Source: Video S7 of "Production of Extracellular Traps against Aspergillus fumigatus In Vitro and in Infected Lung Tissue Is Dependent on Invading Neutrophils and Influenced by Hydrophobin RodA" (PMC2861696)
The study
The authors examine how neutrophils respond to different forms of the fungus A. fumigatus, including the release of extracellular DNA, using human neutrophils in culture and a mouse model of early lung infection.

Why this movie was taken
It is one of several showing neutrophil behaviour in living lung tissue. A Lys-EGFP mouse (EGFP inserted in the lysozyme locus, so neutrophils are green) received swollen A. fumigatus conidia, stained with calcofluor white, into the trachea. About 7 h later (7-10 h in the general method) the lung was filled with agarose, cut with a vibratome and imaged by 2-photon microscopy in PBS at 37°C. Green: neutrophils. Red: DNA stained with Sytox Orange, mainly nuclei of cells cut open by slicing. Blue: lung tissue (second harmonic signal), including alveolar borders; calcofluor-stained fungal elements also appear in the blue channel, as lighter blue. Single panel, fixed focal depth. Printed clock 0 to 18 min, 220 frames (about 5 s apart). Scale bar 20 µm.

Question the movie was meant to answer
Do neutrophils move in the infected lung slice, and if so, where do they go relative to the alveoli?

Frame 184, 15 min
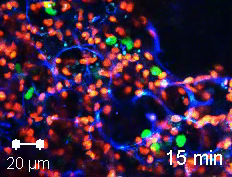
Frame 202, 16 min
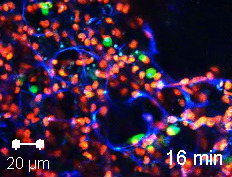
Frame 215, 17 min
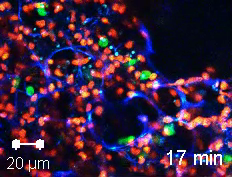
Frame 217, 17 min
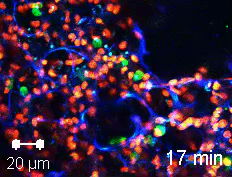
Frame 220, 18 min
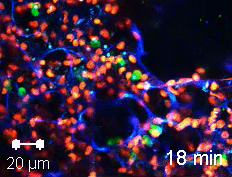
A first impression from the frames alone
A neutrophil gains calcofluor-channel signal as it caps a dead nucleus in a speckled patch: candidate capture of fungal material, debris or both. Seen: at frames 182-188 the cell is evenly EGFP-positive with no obvious blue-channel tint and lies in dark lumen. At about frame 194 it is next to a dead nucleus by a calcofluor-like speckled patch that had been visible for minutes. From frame 201 one side of the cell has a cyan tint that persists to frame 220. The specks are harder to make out where the cell now sits, and EGFP spreads around the Sytox signal. Inference: the cell may have bound or engulfed conidia or stained debris, perhaps while starting to engulf a dead cell. The notes treated the nucleus contact and the calcofluor-like spots separately and did not consider acquisition at this patch. Alternative: EGFP, SHG and calcofluor simply overlap in one optical section, with lateral and depth drift near the end.

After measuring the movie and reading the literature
Neutrophil's cyan tint is overlap, not capture
One neutrophil in an infected lung slice appears to pick up blue fungal stain when it reaches a dead cell, but the blue was already there at the same brightness and stays there when the cell shifts, so no capture is shown.

The limits come first. This is one cell and one event, in one optical plane, with SHG and calcofluor in the same detector band. Raw unmixing and a z-stack are not available, and held-in-place binding could not raise the measured excess.

What is seen: a neutrophil appears in a lumen at about frame 179, evenly green, reaches a dead nucleus beside a speckled patch at about 194-196, and shows a cyan side until the end. Blue inside its outline about doubles, from 71 to 137 grey levels.

Does the cell acquire it? The same tissue pixels were already that blue before it came: the difference is 0.2 (SD 5.7) for frames 200-215 and 7.6 (SD 3.6) for the drifting last frames. Both intervals lie within random placements of the outline. Green regions arriving elsewhere in the movie show about 8-13 on average, so this cell shows no unusual gain. The patch has no lasting loss, and its pattern stays put. When the cell shifts about 3 µm at the end, the blue does not follow.

Two results point the other way and should be weighed. The patch core dimmed from 173 to 127 at frame 192, but before contact, with its green dimming too, and it recovered; a focus change is my inference. Blue is slightly higher at the end, when drift is strongest.

The method can see real cargo. In Video S5, one neutrophil carries a compact cyan body: blue stays at 172-203 along its path, and the places it passed at frames 282-294 are dark (18-26) twelve frames later. A spot of +80 added to the present cell is also detected, though a weaker one might not be. A second cell in this movie shows a tint that depends on the septum beneath it.

The dead nucleus stays in place while green covers it. Whether the neutrophil lies above it, around it, or has begun engulfing it is untested. The identity of the patch is untested too.

Fig. 5E shows this same cell at 15 min, before contact and unmarked; the paper follows another neutrophil along the alveolus. It reports conidium uptake in other recordings, and neutrophil contact with fungus and dead cells is known.

Conclusion: the cyan tint is real on screen and best explained by overlap with a fixed blue patch. Acquisition is not supported, and nothing new remains.

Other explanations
(1) Capture with removal of stained material: for, the cyan side appears on arrival and the core dips to 127 at frame 192. Against: the dip precedes contact and recovers; no excess; no travel. About 3%.
(2) Contact or cupping in place without moving the patch: for, the cell stays about 2 min. Against: no sign of attachment, and the final shift does not drag the blue. Not excluded, about 15-20%; compatible with overlap as cause of the tint.
(3) Engulfment of the dead nucleus: for, green covers the red, red is highest at the end. Against: the nucleus stays in place and one plane cannot separate above, around and inside. Cannot be tested here; about 10%.
(4) EGFP bleed-through alone: +16 (SD 11) for this cell in dark lumen, about 10 elsewhere, against a rise of 66. Rejected as sole cause.
(5) Drift or focus: about 10 px of lateral drift comes after frame 215, but the tint appears by 198-201 with about 2 px. Rejected as cause of the tint; focus change is a likely reason for the core dip, since green fell as well (inference).

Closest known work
Nearest: PMC2861696 (source, opened): neutrophils engulf and carry conidia in the same slices; there cargo moves with cells and a z-stack supports internalisation, here neither holds. PMC6746390 (opened in passages): calcofluor-stained conidia passed from neutrophils to macrophages in zebrafish, with no transfers in the opposite direction; 3D imaging, different host. PMC6962235 (opened in passages): review of necrotic-debris phagocytosis by macrophages and neutrophils; general plausibility only. PMC11696981 (search abstract only, not opened): complement-driven debris clearance in liver. Nothing is left as new.

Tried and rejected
A check tracked a tissue structure instead of the cell in frames 179-192; those rows were discarded and redone in a check (fixed-box values unaffected). A pixel-level screen in a check gave a blue excess of 92 on the darkest background in this movie; it admitted text, image borders and red-bearing pixels, so it was redone by region with these excluded (12.6, 10 regions). I drop the first version. Its S4 half fell from 26.5 on dark to 1.8-3.1 on bright background and was not redone. The newly-green screen in a check (up to 186 in S5, at most 33 in S7) also counts moving fungal clumps, so the tracked S5 spot replaces it as positive control. A second speck (x 166-173, y 135-142) faded from 146 to 121 before the cell reached the patch, beside a red object that faded too; the cell has no matching excess, so lost cargo was rejected.

